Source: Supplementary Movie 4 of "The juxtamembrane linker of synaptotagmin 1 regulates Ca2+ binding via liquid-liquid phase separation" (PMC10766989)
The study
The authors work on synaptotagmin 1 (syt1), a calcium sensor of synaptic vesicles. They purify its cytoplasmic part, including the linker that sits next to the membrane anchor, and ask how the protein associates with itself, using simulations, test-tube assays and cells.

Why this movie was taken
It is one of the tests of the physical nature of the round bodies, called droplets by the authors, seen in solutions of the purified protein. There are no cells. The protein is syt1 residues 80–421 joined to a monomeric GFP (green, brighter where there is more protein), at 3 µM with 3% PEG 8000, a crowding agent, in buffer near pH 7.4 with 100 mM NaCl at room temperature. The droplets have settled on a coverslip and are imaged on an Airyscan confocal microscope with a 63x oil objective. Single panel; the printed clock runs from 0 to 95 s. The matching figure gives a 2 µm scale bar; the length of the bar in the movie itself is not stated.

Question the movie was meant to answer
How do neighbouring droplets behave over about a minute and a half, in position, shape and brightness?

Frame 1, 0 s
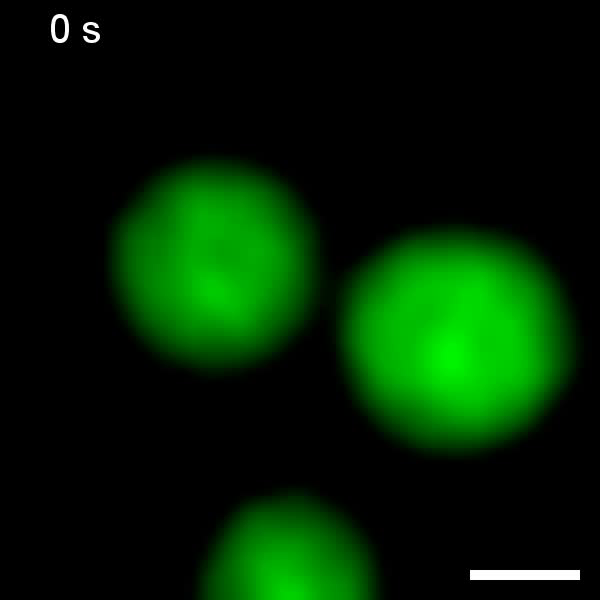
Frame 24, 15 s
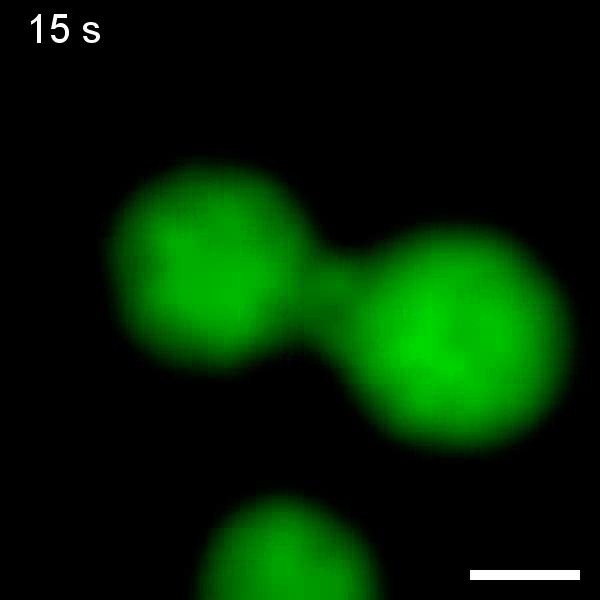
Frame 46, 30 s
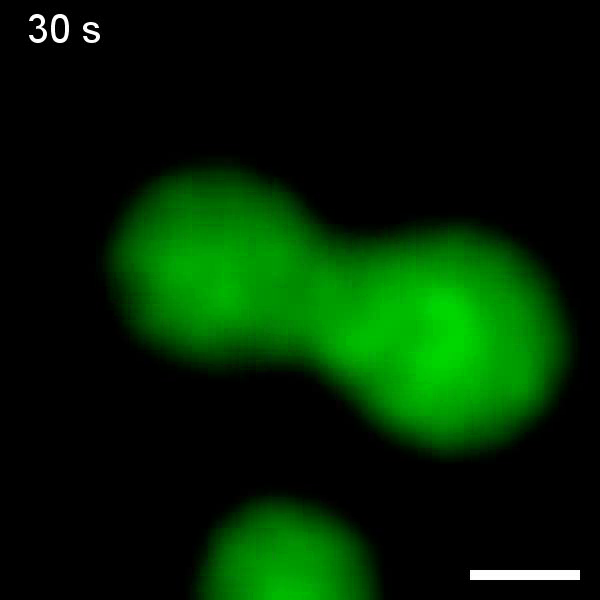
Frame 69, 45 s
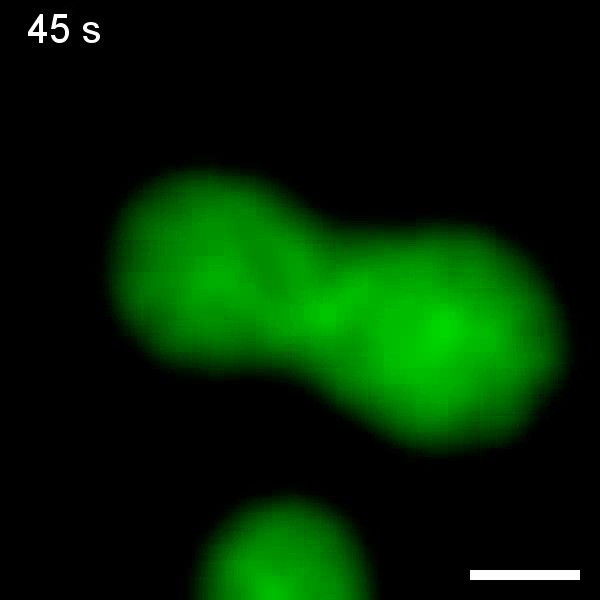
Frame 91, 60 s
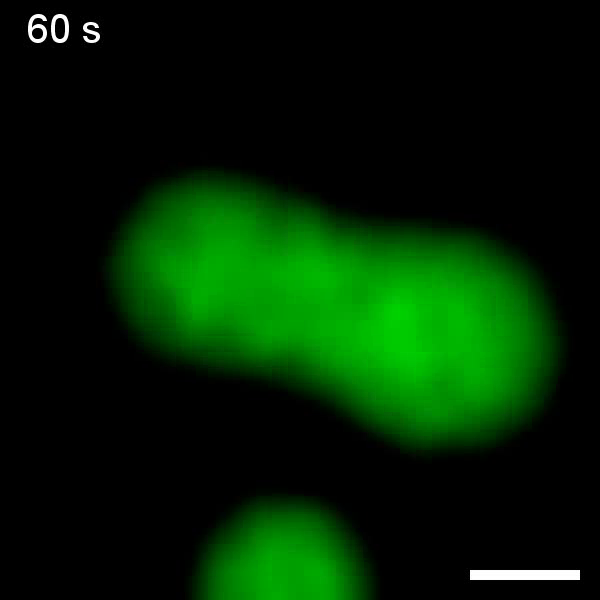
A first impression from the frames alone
A protein bridge spans a visible gap without the droplets approaching. Seen: a dark gap separates the droplets at 0 s. By 5 s a faint bridge lies on the line between their centres and the larger droplet has a tapered shoulder facing its neighbour, yet centres and far ends have not moved measurably. Established: rigid spheres need motion to touch, and simple coalescence begins at contact. Inference: contact may have started below the imaged plane at spreading feet, or a thin syt1 film on the glass may link the droplets, or dilute-phase protein may have condensed in the narrow gap. Any of these would mean that fusion was triggered by wetting or condensation rather than by collision.

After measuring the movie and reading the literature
Settled protein droplets join without visibly moving closer
In the one pair filmed, two resting syt1 droplets become joined across a dark-looking gap within 5 seconds while their centres stay put, but the larger one already bulges toward its neighbour in the first image, so ordinary fusion caught near its onset is the likeliest story; what started it is untested.

Stated first: this is one pair in one movie. No z-stack, earlier image, faster sampling or second fusion event exists here, so what triggers the joining cannot be tested.

What is seen is real. Two settled syt1 droplets with a dark-looking strip between them at 0 s are linked at 5 s and merge into one peanut-shaped body. The file holds 20 distinct images, one each 5 s, so the claim rests on three. The centres do not measurably approach: 257, 252 and 258 px apart, scatter under 0.1 µm, with no focus jump in the third droplet. The neck widens from below threshold to 0.69 and 1.29 µm.

The starting point was misread. At 0 s the large droplet is already drawn toward its neighbour by 10-15 px, about 0.2 µm, across grey levels and fit choices, and by 8-13 px against an ellipse. The same test aimed at 34 other sectors never exceeded 2.7 px, and an isolated droplet in the FRAP movie stays within 3.2 px. The small droplet shows no such bulge. Overlapping blur does not give a one-sided bulge this size, even with a large hidden offset; the 15 levels in the strip itself could be blur, so I do not call that a bridge. The gap is soft as well: 1.0 µm at level 60, 0.5 µm at level 15.

My best reading is ordinary coalescence near its onset. Sphere fits put the plane off the equator, with the widest parts between 0.6 µm short of touching and 0.2 µm overlapping, so contact outside the plane is allowed, not shown. Where drops first touch depends on wetting, and one plane can show a false gap.

Two results do not sit easily with this. The small droplet's facing side is flattened, not drawn out, at 5 s, and onset fits range from -1.1 to +4.4 s, so fusion may have begun after the first image. A foot advancing from the large droplet along the glass would explain the one-sidedness. Condensates do wet glass and no coating is stated in the Methods read, but no film is seen and the black level would hide one. "Wetting or condensation rather than collision" remains untested.

The paper reports the fusion and shows 0 and 10 s in Fig. 4a without discussing the gap in the passages read. Figs 3, 5 and Supplementary Fig. 7 add no second event. It is a modest case of a known kind.

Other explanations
1. A wetting foot or film on the glass links the droplets first (about 13%). For: one-sided bulge at 0 and 5 s; no coating stated in the droplet Methods read; condensates commonly wet glass (PMC10586374; PMC11145189). Against: no film seen, but clipping to black means a thin one could not be seen.
2. Sub-resolution approach or rocking under 0.1 µm, between images (about 10%). For: distance 4 px smaller at 5 s. Against: reverses at 10 s and lies within scatter.
3. Condensation of dilute-phase protein in the gap (about 4%). For: bridge dimmer than droplets. Against: thin or out-of-plane necks are also dim; the 0 s change is a bulge of one droplet.
4. Blur or display artefact for the whole event (about 3%); plausible for the 0 s mid-gap signal alone. Against: the neck passes 2 µm and the bodies merge.

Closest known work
Nearest opened: PMC10673007 (by passages), review of confined-drop coalescence: where contact starts depends on contact angle, and bridge growth on substrate and viscosity. Same kind of event; mostly larger drops of simple liquids. Left as new: only that one syt1 pair shows a one-sided bulge and joins with no measured approach in one plane.
PMC10766989 (source, by passages): same droplets; fusion reported, onset not analysed.
PMC11145189 (by passages): condensate spreading and adhesion on glass; fusion filmed at 4.47 s for aspect ratio, not onset.
PMC10586374 (by passages): macromolecular droplets wet common glass; no gap-bridging case in passages read.
PMC8514506 (by passages): fusion dynamics of trapped condensates brought together.
PMC10044877 (by passages): DNA droplet fusion at 5 s intervals on BSA-coated glass; whole-shape relaxation.
PMC11243323 (by passages): delayed coalescence at liquid interfaces; macroscopic.
PMC10441399 (preprint of source): not opened.

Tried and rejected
Superposed far-side tails gave 0.2 levels mid-gap against 15 observed; first taken as proof of a bridge at 0 s, then withdrawn because a large hidden offset gives 22 levels from blur alone. Thresholded centre-of-mass rejected for centres because the bulge shifts it. Neck power laws: t^1/2 fits better than t^0.75 or t^1 at all four levels, but onset shifts with level, so no mechanism drawn. Neck dimness rejected as proof of an out-of-plane neck. Ellipse baselines: bulge of the large droplet at 0 s stays (7.6-13.1 px) but the small droplet's near side becomes -3.6 to 1.1 px, and two 5 s fits failed. Nine literature searches found no direct report of non-contact condensate fusion.

